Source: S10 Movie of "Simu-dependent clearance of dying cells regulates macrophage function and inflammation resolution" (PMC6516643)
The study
The authors use living Drosophila embryos to ask how dying cells, and the apoptotic cell clearance receptor Simu, affect the behaviour of embryonic macrophages, including their migration and their behaviour after laser wounding of the epithelium.

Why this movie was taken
It is the control (simu wild-type) embryo, w;;srp-3x-mCherry/da-GAL4,UAS-GC3ai, at stage 15, seen from the ventral side and laser-wounded at the midline. Left panel: macrophages (srp-3x-mCherry). Middle panel: GC3ai, a caspase-activated GFP expressed ubiquitously that marks apoptotic cells and their fragments. Right panel: merge, macrophages purple, GC3ai green. Coloured dots and lines are macrophage tracks; the asterisk marks the wound position. The first half shows the whole field, from a pre-wound image to 60 min after wounding; the second half replays the boxed region enlarged. Frames are projections of z-stacks, taken every 2 min according to the methods. Scale bars 20 µm.

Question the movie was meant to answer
What do macrophages do after a wound in a control embryo, and how do they relate to any GC3ai-labelled particles present?

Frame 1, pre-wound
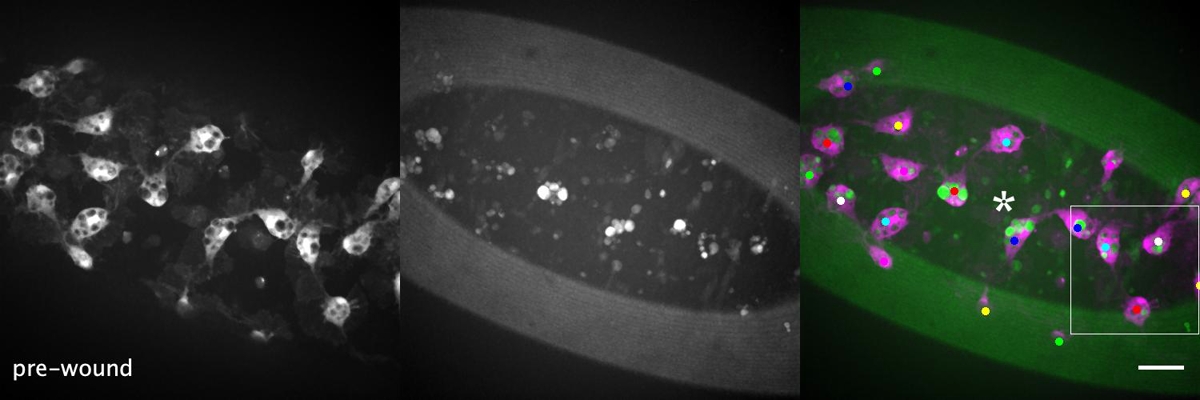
Drosophila macrophages (hemocytes), marked by srp-3x-mCherry, patrol the narrow space beneath the ventral epithelium and over the nerve cord. By stage 15 they have normally dispersed from the head and spread out, partly through contact repulsion. They also clear cells that die during development, especially in the nervous system. Simu, intact here, recognises phosphatidylserine on dying cells and promotes their uptake. GC3ai fluoresces after caspase cleavage, so it shows where that debris lies. Laser wounding will add a competing cue: in this embryo, damaged epithelium is known to trigger a calcium wave and hydrogen peroxide production that draws macrophages in. The experiment tests how cells already handling corpses respond.

At this point the epithelium is unwounded, and the macrophages are spread along the ventral side, with none centred on the planned wound site. Many are packed with rounded compartments that exclude mCherry, which are probably phagosomes. Several of these compartments hold bright GC3ai, most clearly in the cells nearest the future wound, so these cells have already engulfed apoptotic material. Compartments without GC3ai may hold older, degraded cargo. Fainter GC3ai particles outside macrophages probably await clearance or sit in other cells such as glia. Short, extended processes suggest the macrophages are motile, but a single frame cannot show movement.

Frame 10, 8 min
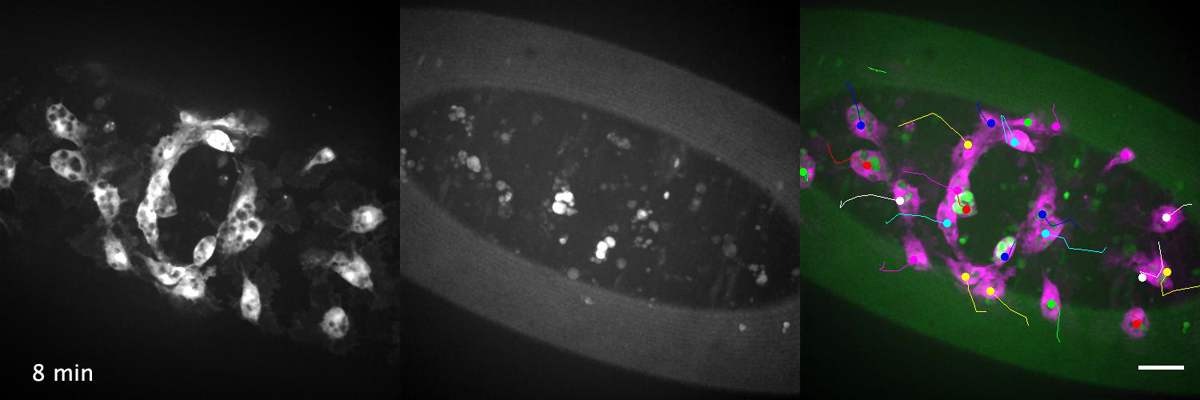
The wound has overridden the macrophages' dispersed patrol, and nearby cells now converge on its margin. At 2 min most have shifted only a little; the main migration falls between 2 and 6 min, with cells closing from all sides at roughly several µm/min. By 8 min movement at the edge slows, and the arrivals spread along it, touching one another in a nearly complete ring. This inward polarity fits a gradient from damaged epithelium, probably requiring hydrogen peroxide and Arp2/3-driven lamellipodia, though neither is visible here. The centre stays largely empty of macrophages, perhaps because the intact edge gives better traction or holds the most accessible debris.

Carrying corpses does not prevent recruitment: heavily vacuolated cells join the ring. The two brightest GC3ai-loaded macrophages, already beside the wound, keep their cargo and move little; one loses its long processes and rounds up. Several more distant cells, including some in the boxed region, have not joined, perhaps because the cue is weaker there or corpses compete.

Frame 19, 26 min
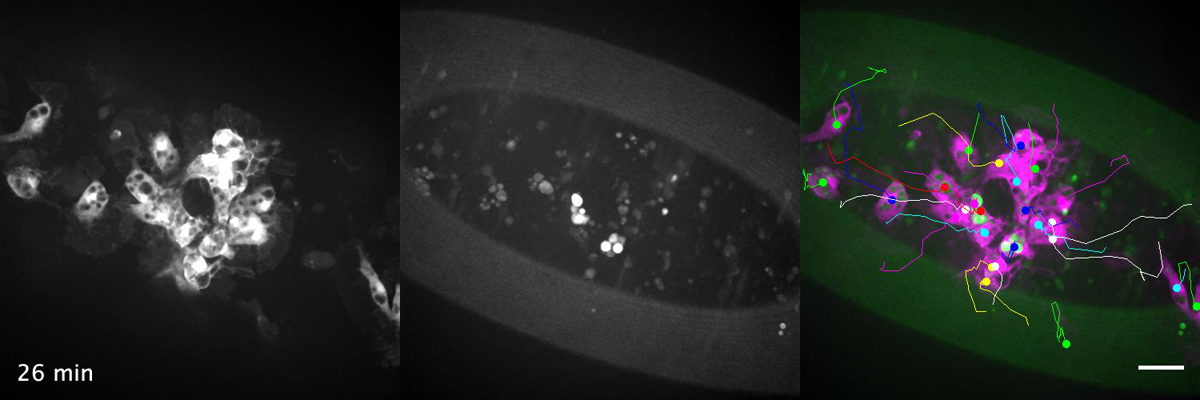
The response moves from arrival at the wound edge to crowding of a shrinking gap. The space inside the macrophage ring draws in from roughly 28 by 45 µm at 8 min to about 15 by 22 µm at 20 min, then narrows only slightly to about 13 by 16 µm. The macrophages are probably following the epithelial margin as the hole contracts (other work implicates an actomyosin cable), though crawling inward over debris could contribute; the unlabelled epithelium cannot settle this.

A second set of cells arrives between about 10 and 20 min, some as elongated cells travelling about 50 µm. Two of them come from the boxed region and cover roughly 33 and 43 µm in these 10 min. The wound cue therefore reaches further than the early response suggested: several cells I described as not joining were merely late. One carries GC3ai-positive cargo, so corpses do not bar its recruitment. Other macrophages stay away or head elsewhere, so recruitment remains partial.

The two brightest GC3ai-loaded macrophages stay at the margin as the ring closes around them. Their cargo still shines as discrete rounded bodies, so digestion has not visibly cleared the signal.

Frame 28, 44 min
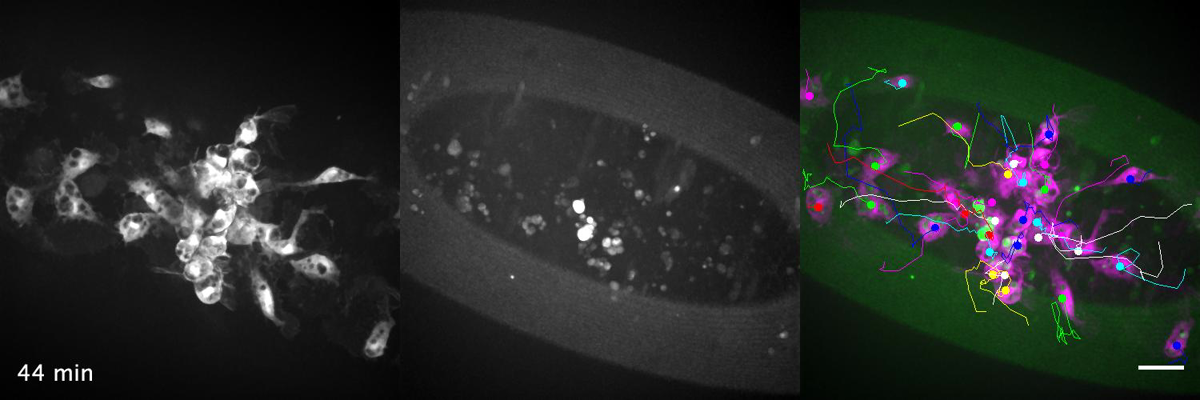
The macrophage ring gives way to a compact cluster, probably as the wound closes or the cells crawl into the remaining space. The central gap persists at 30 min and the ring opens on one side by 32 min. By 34 min the cells form a column running across the embryo, which fills in and tightens to 44 min. Without an epithelial label, closure remains a guess. Cells at both ends spread fan-like protrusions outward, so they remain motile, but there is no mass dispersal.

Recruitment continues: elongated cells approach from the flanks, and several macrophages that had stayed away shift about 20 µm inward. Others near the cluster wander or retreat slightly, suggesting a weakening or patchy cue.

Of the two bright GC3ai loads, one keeps its full brightness while the other starts to dim after about 36 min, although the surrounding signal does not fall; phagosome acidification, digestion or movement in depth could explain this. The outermost body of the persistent load now has no distinct mCherry rim, so it may lie outside its macrophage, where digestion would not reach it, or in a part too thin to see. Large mCherry-excluding compartments without strong GC3ai may hold necrotic wound debris, which need not activate caspases.

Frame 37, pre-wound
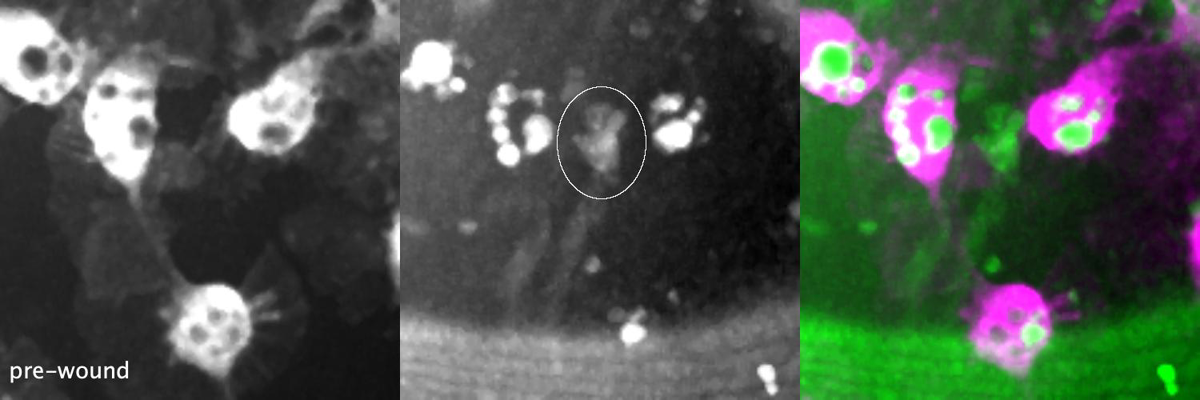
Between 44 and 60 min the macrophages stay clustered at the wound, so retention outlasts the rapid recruitment phase. Edge cells throw out fan-like protrusions without leaving as a group, and peripheral cells wander with little net gain. Many clustered cells are stretched into thin rims around large mCherry-excluding vacuoles, which become more prominent by 54 to 60 min. This fits uptake of necrotic wound debris, which appears as uptake of unlabelled particles in other work, or phagosome fusion, which also occurs there (PMC7612538), though neither is seen directly. One bright GC3ai load fades strongly, far more than its surroundings, so its cargo is probably being acidified or digested, or is moving in depth. The other still shines at 60 min.

The movie then restarts before wounding, enlarging a region to one side of the wound. GC3ai bodies fit inside the mCherry-excluding compartments, strengthening their identification as phagosomes holding apoptotic cargo. The circled GC3ai-positive body lies outside the bright macrophage cell bodies, between two corpse-laden cells. It is dimmer and irregular, so it is probably a dying cell or fragment not yet engulfed. Thin lamellae spread nearby, but contact with it is unclear.

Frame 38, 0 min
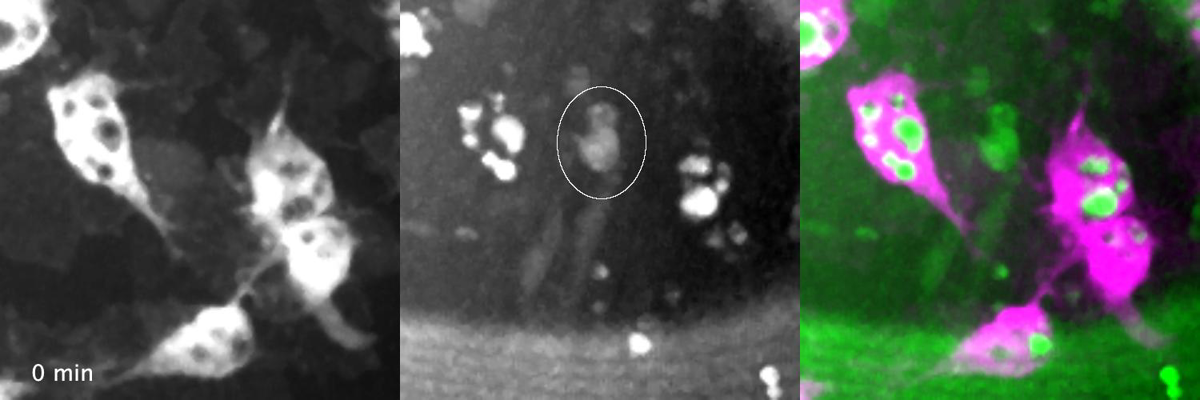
The macrophages move and change shape around the circled dying cell without engulfing it. The macrophage on one side shifts by about a cell diameter and meets another that has probably entered from outside the enlarged region. The one on the other side moves slightly away, toward the wound site; the long process that tied it to the lowest macrophage before wounding is gone, and a shorter tapered tail remains. The lowest cell changes from rounded with radiating filopodia to elongated, linked to the pair by a thin process. Because only one interval is seen, ordinary patrol and an early wound response cannot be separated.

The bright GC3ai bodies travel with their macrophages, confirming that they are carried inside. The circled body stays put, as does a small free particle below it. It becomes rounder, with two lobes, consistent with an apoptotic cell condensing or starting to fragment, though a change in depth or orientation could look similar. No mCherry-rich body encloses it, so the earlier reading of an uncleared corpse holds; faint lamellae could still touch it.

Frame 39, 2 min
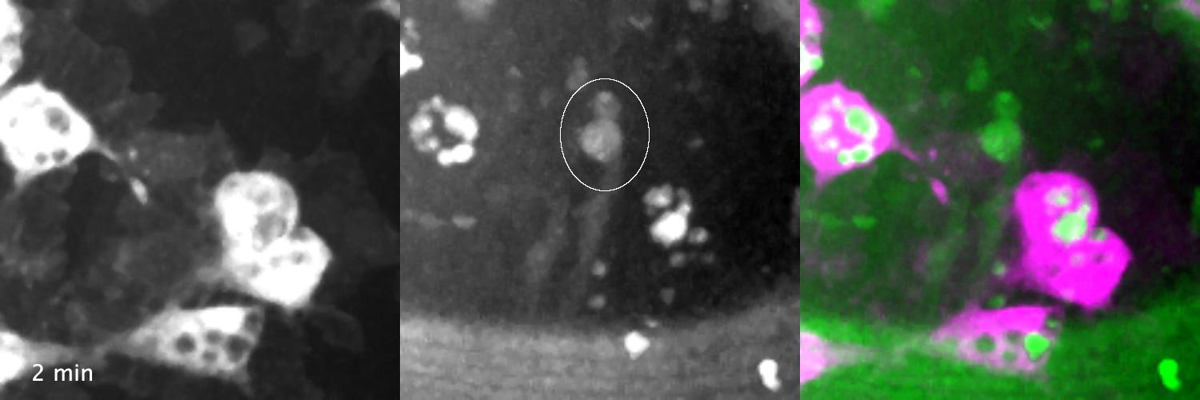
The macrophages shift from extended to more compact shapes and still leave the circled dying cell uncleared. The macrophage on one side moves away from it by most of a cell diameter and rounds up. Its long process shortens into a thin, beaded strand, probably a trailing tail being pulled in, with a swelling that may still be tethered. The wound lies beyond the edge it is moving toward, and in the whole-field view this corpse-laden cell goes on to join the ring, so this is most likely the start of recruitment. The touching pair on the other side loses its pointed processes and packs together, perhaps as actomyosin contraction or contact between the cells resets their polarity. The lowest macrophage instead stretches toward a neighbour, so the response is not uniform.

GC3ai-positive phagosomes again travel with their hosts. The circled body stays put as a rounder main mass with a smaller lobe, consistent with apoptotic fragmentation. Its clearance is evidently not immediate even with Simu present and corpse-laden macrophages nearby.

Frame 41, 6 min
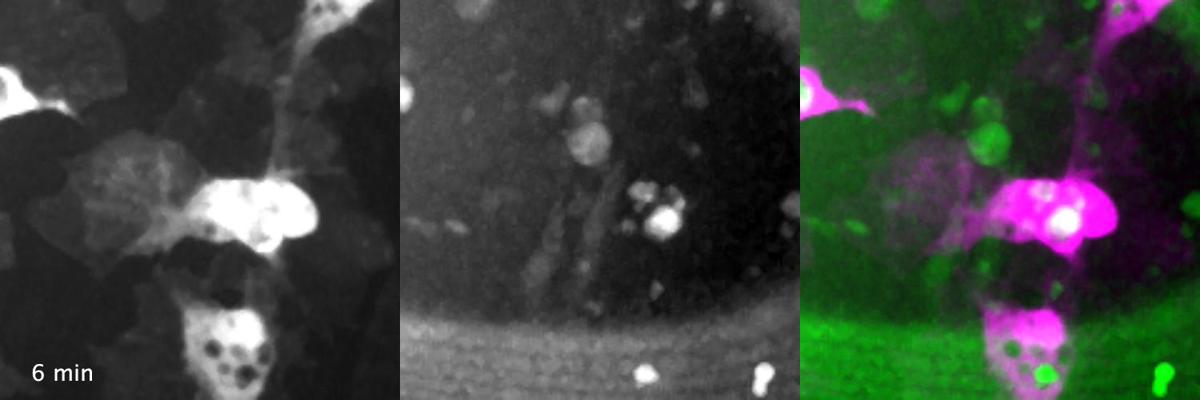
The macrophages around the circled dying cell respond unequally during the main recruitment phase. The one nearest the wound nearly leaves the enlarged view on the wound side, trailing a tapered process; in the whole-field view it takes its place in the ring, carrying its GC3ai cargo past the uncleared corpse. The touching pair first overlaps into one mass, then elongates and sends a broad, thin lamella toward the wound side, probably built by branched actin. The lowest macrophage breaks its link to its neighbour, rounds up by 4 min, then shifts away, so a shared cue does not turn every cell. Another macrophage enters, with a long, faint process reaching toward the pair; contact with it is likely but unproven.

The dying cell barely changes, keeping its two lobes. At 4 min a faint lamella overlaps its edge, and by 6 min the fan still reaches close by. If they touch, contact has not led to engulfment, but the projection may superimpose different depths. GC3ai-positive phagosomes remain inside their hosts, so corpse-laden macrophages can still spread and migrate.

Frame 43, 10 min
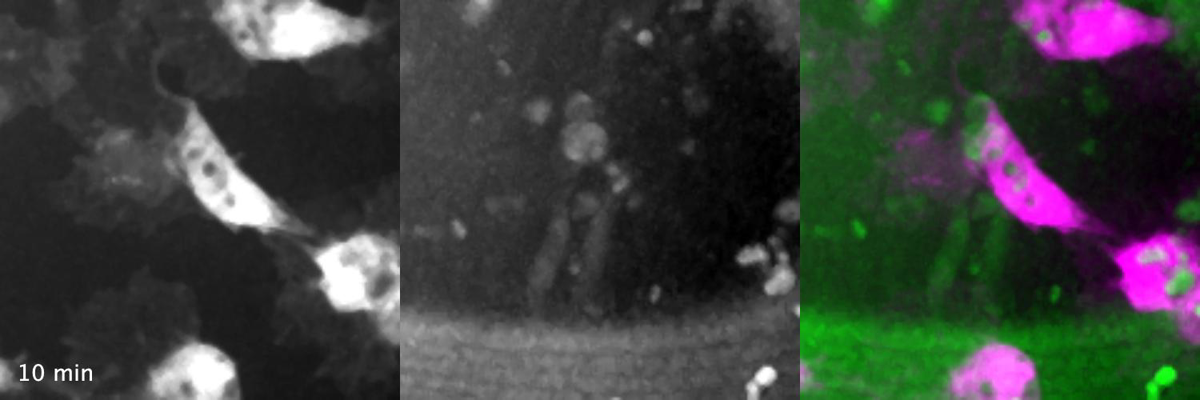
The two overlapping macrophages separate, and one comes to lie against the circled dying cell. They first stretch into one slanting mass, then by 10 min they are distinct bodies joined only by thin, tapering strands, probably retraction fibres or residual adhesions. This resembles the contact repulsion known to disperse these cells, though the partner also moves toward the wound, so the wound cue could help draw them apart. The departing cell, heading away from the wound, carries the large GC3ai cargo, so that load belonged to it; its partner keeps only small, weaker GC3ai bodies. The carried cargo dims by about a third between 6 and 10 min, more than the surrounding signal, perhaps through acidification or a change in depth.

The partner becomes spindle-shaped, its flank overlapping the dying cell and a thin curved process reaching beyond it. This is the closest apparent approach yet, but no mCherry rim encloses the two-lobed body, which stays put and keeps its signal. It may be the start of corpse recognition, or simply passage at another depth. Meanwhile the macrophage that had extended the long process loses it and brings its body nearer, while the lowest macrophage continues away.

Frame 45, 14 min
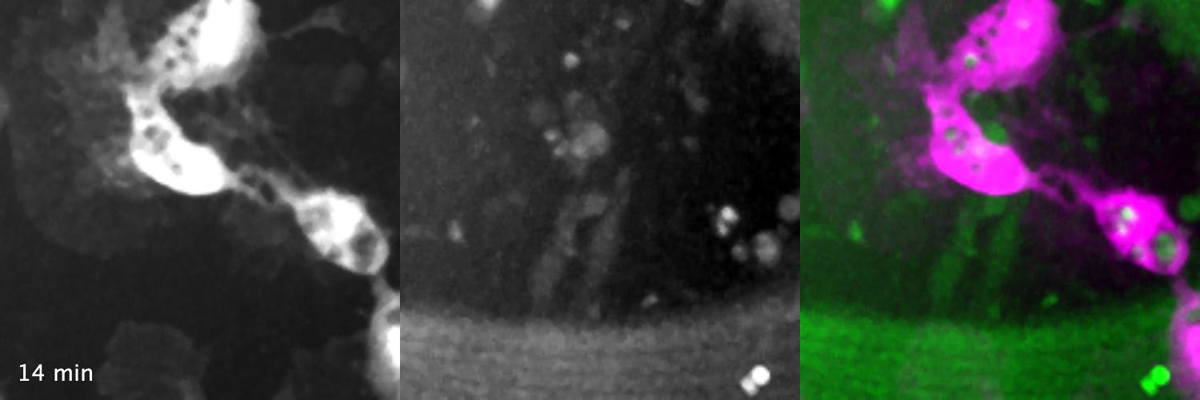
The macrophage beside the circled dying cell slides across it rather than engulfing it. At 10 min the corpse overlaps one flank of this spindle-shaped cell; by 12 min it lies on the opposite flank, and at 14 min the shortened, thicker macrophage curves partly around it. No mCherry-excluding compartment encloses the main lobe, so this is prolonged apparent contact, perhaps tethering, but not uptake. The smaller lobe dims, possibly from fragmentation or a depth change. The small GC3ai bodies passing beside the corpse move with the macrophage's vacuoles, so they are older cargo rather than fresh fragments.

The separation I likened to contact repulsion proves temporary. The heavily loaded macrophage retreats at 12 min, drawing out a long, thin tether, then returns by 14 min, joined through a mesh of short processes. The macrophage above also moves in and appears to touch the partner, giving a chain of cells. These two leading cells are both shifting toward the wound, so a shared wound cue could outweigh repulsion between them, while the lowest macrophage leaves the view in another direction.

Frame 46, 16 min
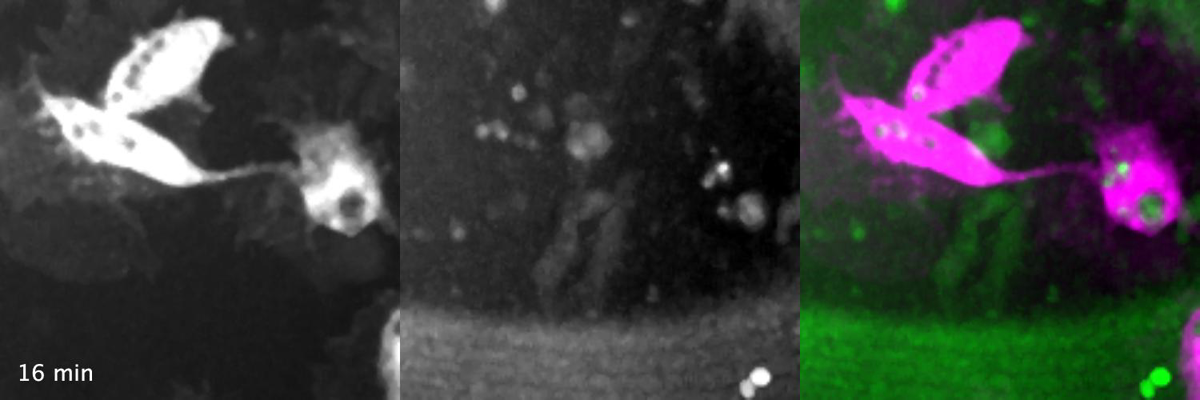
The macrophage that had curved around the circled dying cell now slides off it toward the wound, leaving it uncleared. It stretches into a spindle, pushes a spiky front in the wound's direction and tapers behind. Its small GC3ai bodies travel with it, as carried cargo should, while the corpse stays put beside its trailing half, still bright and without an mCherry rim. The contact at 14 min therefore did not lead to uptake within this interval; the wound cue may have outcompeted the corpse, recognition may have failed, or the two may lie at different depths.

The mesh joining this macrophage to the heavily loaded one has been reduced to a single long tether, probably because most adhesions released as the cells pulled apart. The loaded cell also separates from its neighbour on the far side and spreads a broad, ruffled lamella, so its large GC3ai phagosome, clearly ringed by mCherry, does not stop it repolarising. The third macrophage compacts into a spindle but keeps touching its partner, and the two advance together. The chain is thus splitting into cells recruited to the wound and one that stays behind.

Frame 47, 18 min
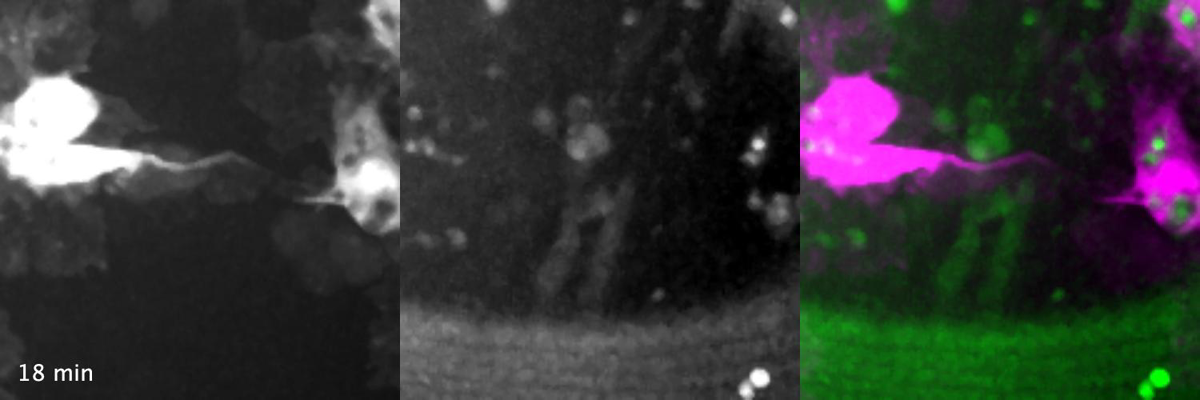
The macrophages on either side of the circled dying cell pull apart, and the tether joining them gives way. A gap now separates a long, wavy tail on the spindle-shaped macrophage from a short spike on the heavily loaded one. The bond was probably stretched until adhesion failed, leaving two retraction fibres, though a thread too thin or dim to see could remain. The spindle-shaped cell is heading for the wound while the loaded one stays behind, so neighbours of the same corpse respond differently to the injury. The third macrophage rounds up and moves with its spindle-shaped partner, packed against it, so not all contacts repel.

GC3ai-positive phagosomes leave with their hosts, while the corpse stays behind. The tail skims its lower edge and a faint lamella or other thin mCherry-positive body lies beneath it, but no mCherry rim surrounds it. Smaller GC3ai bodies, faint at 16 min, now stand out beside the main mass, consistent with continuing apoptotic fragmentation or a change in depth. Proximity has still not produced uptake.

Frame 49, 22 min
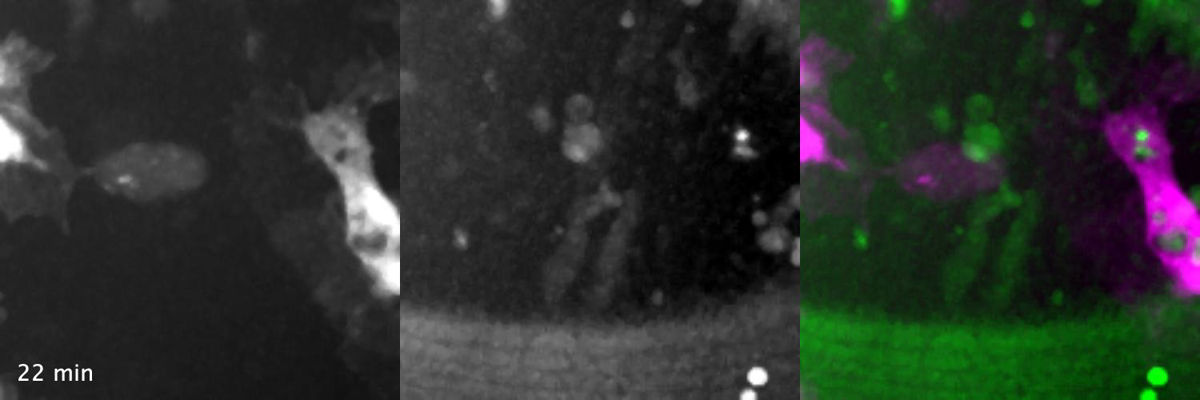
The spindle-shaped macrophage and its partner leave the enlarged view on the wound side, ending this encounter without uptake. In the whole-field view they are the late recruits that reach the wound cluster at about 20 min, so passing an uncleared corpse did not stop them. The long tail is gone by 20 min, probably pulled in or broken, while spread lamellae remain at the trailing margin. What stays behind is a smooth, weakly mCherry-positive oval body with a bright spot inside, which hardly moves between 20 and 22 min. It could be a macrophage expressing little mCherry, one lying at another depth, or a piece shed as the tail released. A thin process appears to link it to the departing macrophage's lamella by 22 min.

The dying cell overlaps one end of this body but keeps its lobes and GC3ai signal, so it remains uncleared. The heavily loaded macrophage loses its spike and stretches into a narrow-waisted form, its two GC3ai cargoes moving apart inside it, and spreads faint lamellae: corpse load still does not prevent remodelling.

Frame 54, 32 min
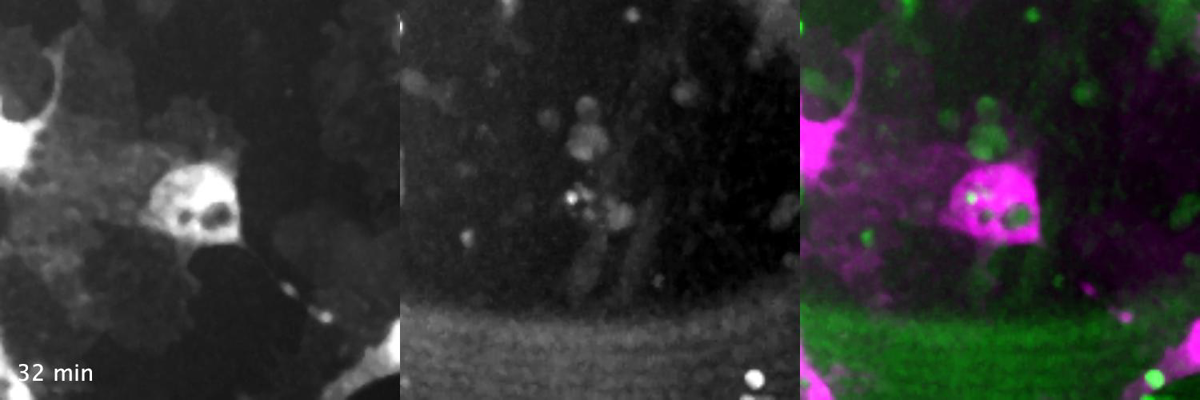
The heavily loaded macrophage turns back, pulls free of a neighbour and crawls to the circled dying cell. From 24 to 28 min it stretches into a spindle with a long rear tail. By 30 min it broadens at the front while the tail still reaches the neighbour, and by 32 min the body is compact and the tail reduced to a few mCherry beads. Actomyosin contraction probably pulled in the rear until the tether broke or thinned. Its GC3ai-positive phagosomes travel with it, so a large load still permits directed crawling.

The body now lies against the corpse, with a faint lamella overlapping it, but the lobed GC3ai mass stays outside the vacuoles. A corpse-derived cue could have drawn the cell, but the corpse also lies on its path to the wound, so a late wound response or patrol is possible.

The oval body stands alone from 24 min, then is lost beneath the macrophage and lamellae by 32 min; uptake, fusion or simple masking are all possible. The other macrophage also spreads back toward the corpse, its lamella meeting or overlapping the first.

